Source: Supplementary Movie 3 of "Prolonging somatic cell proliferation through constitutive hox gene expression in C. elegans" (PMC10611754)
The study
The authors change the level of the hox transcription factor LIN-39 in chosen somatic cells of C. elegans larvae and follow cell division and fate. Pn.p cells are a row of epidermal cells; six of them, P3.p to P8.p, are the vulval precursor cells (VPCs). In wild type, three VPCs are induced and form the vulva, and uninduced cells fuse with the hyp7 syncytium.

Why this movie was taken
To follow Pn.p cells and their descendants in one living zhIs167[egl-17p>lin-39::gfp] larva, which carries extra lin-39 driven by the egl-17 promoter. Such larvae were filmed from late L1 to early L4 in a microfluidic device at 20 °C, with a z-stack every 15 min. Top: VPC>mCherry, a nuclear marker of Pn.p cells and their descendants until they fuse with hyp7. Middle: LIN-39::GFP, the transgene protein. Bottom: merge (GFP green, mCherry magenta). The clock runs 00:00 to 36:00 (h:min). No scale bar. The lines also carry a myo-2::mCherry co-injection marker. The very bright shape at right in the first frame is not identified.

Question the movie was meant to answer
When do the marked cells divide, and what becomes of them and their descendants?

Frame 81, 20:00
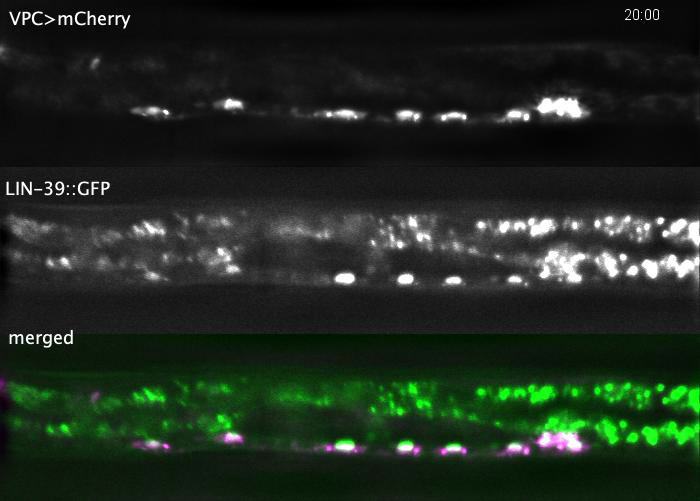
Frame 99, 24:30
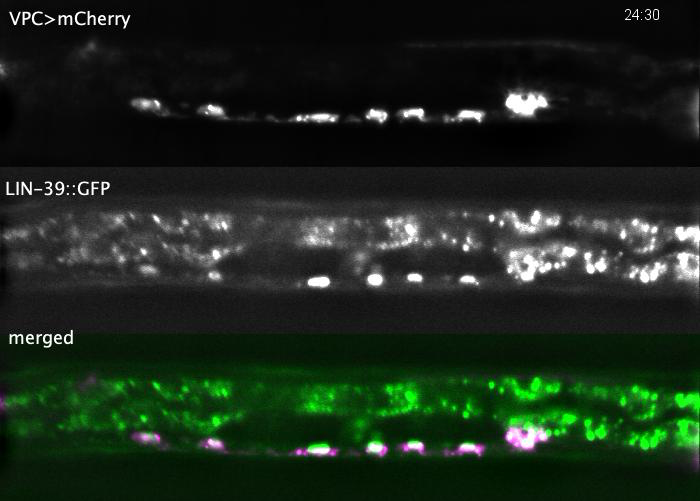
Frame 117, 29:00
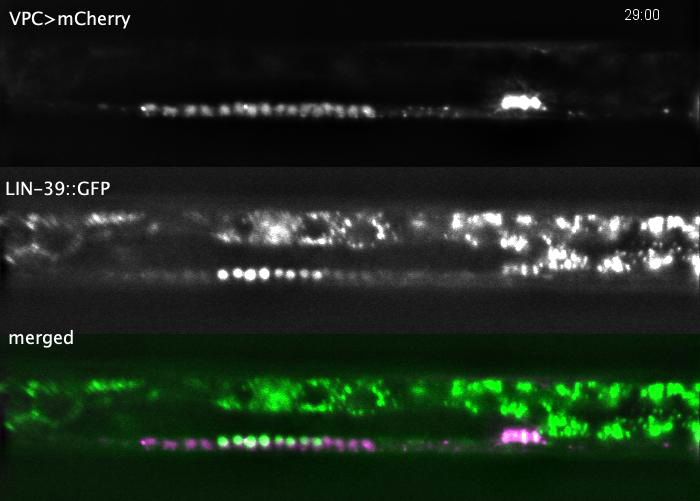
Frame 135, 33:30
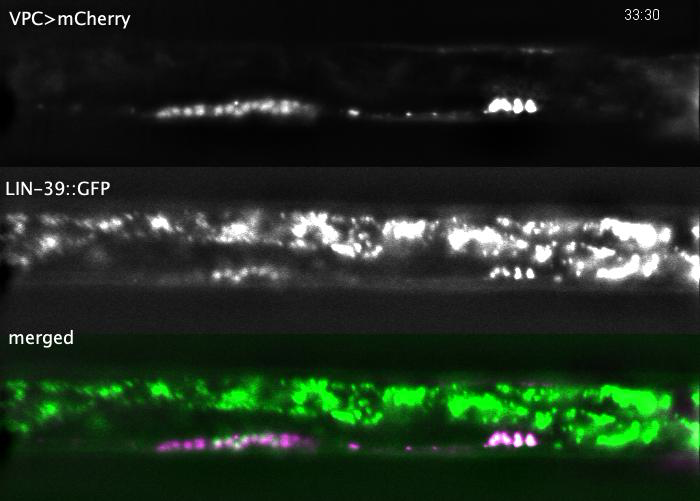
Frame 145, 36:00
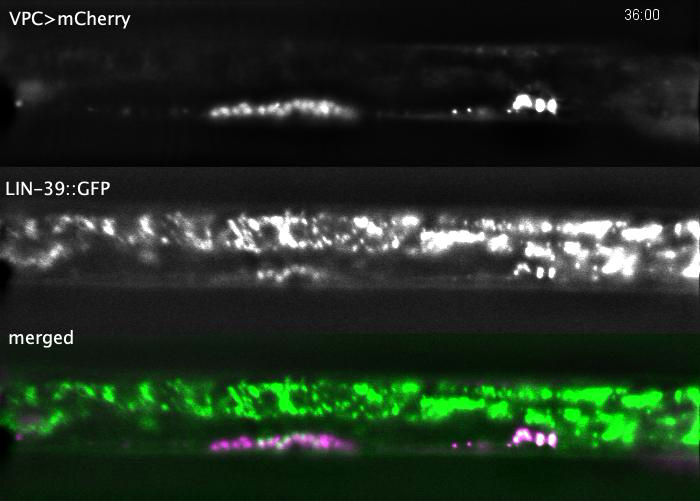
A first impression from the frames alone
A near-symmetric pattern of low, high, high and low lineages suggests two adjacent primary-like fates. Seen: at 28:45-29:00 about eight adjacent nuclei are LIN-39::GFP-bright, flanked on each side by about four that keep VPC>mCherry but are weak in GFP. The gonad centre lies over the border of the two bright lineages. Established: egl-17 reporters mark the primary lineage in L3, and Notch lateral signalling normally prevents adjacent primaries. Inference: the arrangement looks like secondary-primary-primary-secondary, as if the P6.p position were occupied by two cells or lateral inhibition had failed between two neighbours. It is more specific than general over-induction. Because the transgene uses egl-17p, its GFP is itself a fate readout.

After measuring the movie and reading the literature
Two neighbouring vulval lineages both look primary
In one filmed worm, two side-by-side vulval precursor cells instead of one kept the high reporter level expected of the central vulval fate, with a low-level lineage on each side; the authors already mark this in a supplementary figure, but the cell ancestry drawn there does not match their own movie.

First, what cannot be tested: this movie has no separate fate marker, anchor-cell marker or Notch readout. Everything below concerns one larva and one reporter, which is also the perturbing protein.

The pattern is real. In 5 of 5 frames from 28:15 to 29:15, eight adjacent nuclei are GFP-bright, in two groups of four, with low nuclei on each side. At 28:45 peaks are about 67-77, 247-253, 197-215 and 73-94. The first bright group is clipped and the second is weaker, so they are not shown to be equal. By 29:45 the steps are gone.

Following cells through division, the sixteen nuclei are four lineages, L2, A, B and C, each dividing twice. The neighbours outside, L1 and D, divide once and lose mCherry at 28:00, as uninduced cells do. Before division C and D were also GFP-positive (227 and 216), so the contrast appears only after division. In Movie 2, same strain, one group is bright: 0 of 1 comparison movies repeats the finding.

Two adjacent 1°-like lineages is a fair reading, about 0.75. The authors made it: Fig. S3B marks this animal with two adjacent '1°' lines, using strong LIN-39::GFP as the criterion. That agreement is not independent evidence. A review notes that persistent egl-17 signal need not mean primary fate.

Failed lateral inhibition is not shown. Both flanks look secondary, and two cells near one anchor cell could each be strongly induced. Gonadal nuclei lie between A and B in 5 of 8 frames, but near or over B in the rest, and similar spots lie between two cells in one Movie 2 frame with a single primary.

What is left as new is a correction. The figure draws P5.p duplicated by 11 h. A is single in all frames from 6:30 to 11:30 and in the sampled frames to 26:30, then gives two and four nuclei. The panel labelled 11 h best fits 26:45 (r=0.86, first of 121; 0.57 at 11:00), the first L3 division. This rests on hand-read positions. Labels then shift between panels, and the left flank comes from the cell labelled P4.p at 27:15.

A and B may still be sisters born before 3:00; the birth is not filmed, and B is usually nearer C than A. Finding confirmed, already in the source; ancestry and cause open.

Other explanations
1. Only A is 1°; B is a 2° lineage with perduring or self-amplified LIN-39::GFP. For: B below A; C and D GFP-positive before division. Against: C falls sharply while B stays high (frames 112-118). About 0.2.
2. Authors' drawing: P5.p duplicated between 7:45 and 11:00. Against: A is single in all frames 30-47, and the panel labelled 11 h fits frame 108 (26:45) at r=0.86, rank 1 of 121, against 0.57 at frame 45 (11:00). Limits: six positions were read by hand from a small image, and no other panel was run as a positive control. About 0.05 as drawn.
3. A and B are non-sister neighbours (P5.p and P6.p): about 0.35; not separable from early sisters here.
4. Artefact of saturation, focus or display: cannot make the B-to-C step, which is unsaturated and present in 5 of 5 frames. About 0.03.

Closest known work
Nearest: PMC10611754 (source, opened): same animal, same two adjacent '1°' groups. What is left: adjacency is not discussed, and the drawn P5.p ancestry conflicts with the movie.
PMC6316802 (opened, passages): egl-17 reporter is high in 1° and transient in presumptive 2° cells, and persists in 2° cells when LIP-1, DEP-1 or other LIN-12 targets are lost, where it may not report 1° fate. It also says LIN-39 likely helps drive lag-2. Same: high egl-17 in more than one lineage. Differs: loss of inhibitors, not extra LIN-39.
PMC519001 (opened, passages): graded egl-17::cfp in L2 before lateral inhibition acts. Differs: another perturbation and earlier stage.
PMC7286359 (not opened, abstract only): loss of anchor cell polarity spreads EGF.
Eight searches (38 are the seven logged by number; no other was used to support a claim) gave no open paper on adjacent primaries from extra LIN-39; absence from this search is weak evidence.

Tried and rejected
Division of A between 7:45 and 11:00: absent in every frame from 30 to 47; the same kind of display shows the real divisions at 107-115. Template sweep of the '11 h' panel: frame 108 is 3.4 SD above the mean, next best 0.76. Birth of A, B and C: A and B are already apart at 3:00, and frames 2-11 are almost empty, so sister relation cannot be tested. Numbering by position: an extra anterior cell is visible to frame 24 and not in 27, and E lies beyond D, so P4/P5/P6 names are not certain. Gonad landmark: in Movie 2 the similar spot sits near the single bright cell, but at frame 84 two spots (about 332, 358) lie between it (363) and its neighbour (316), so spots between two cells do not prove two primaries.

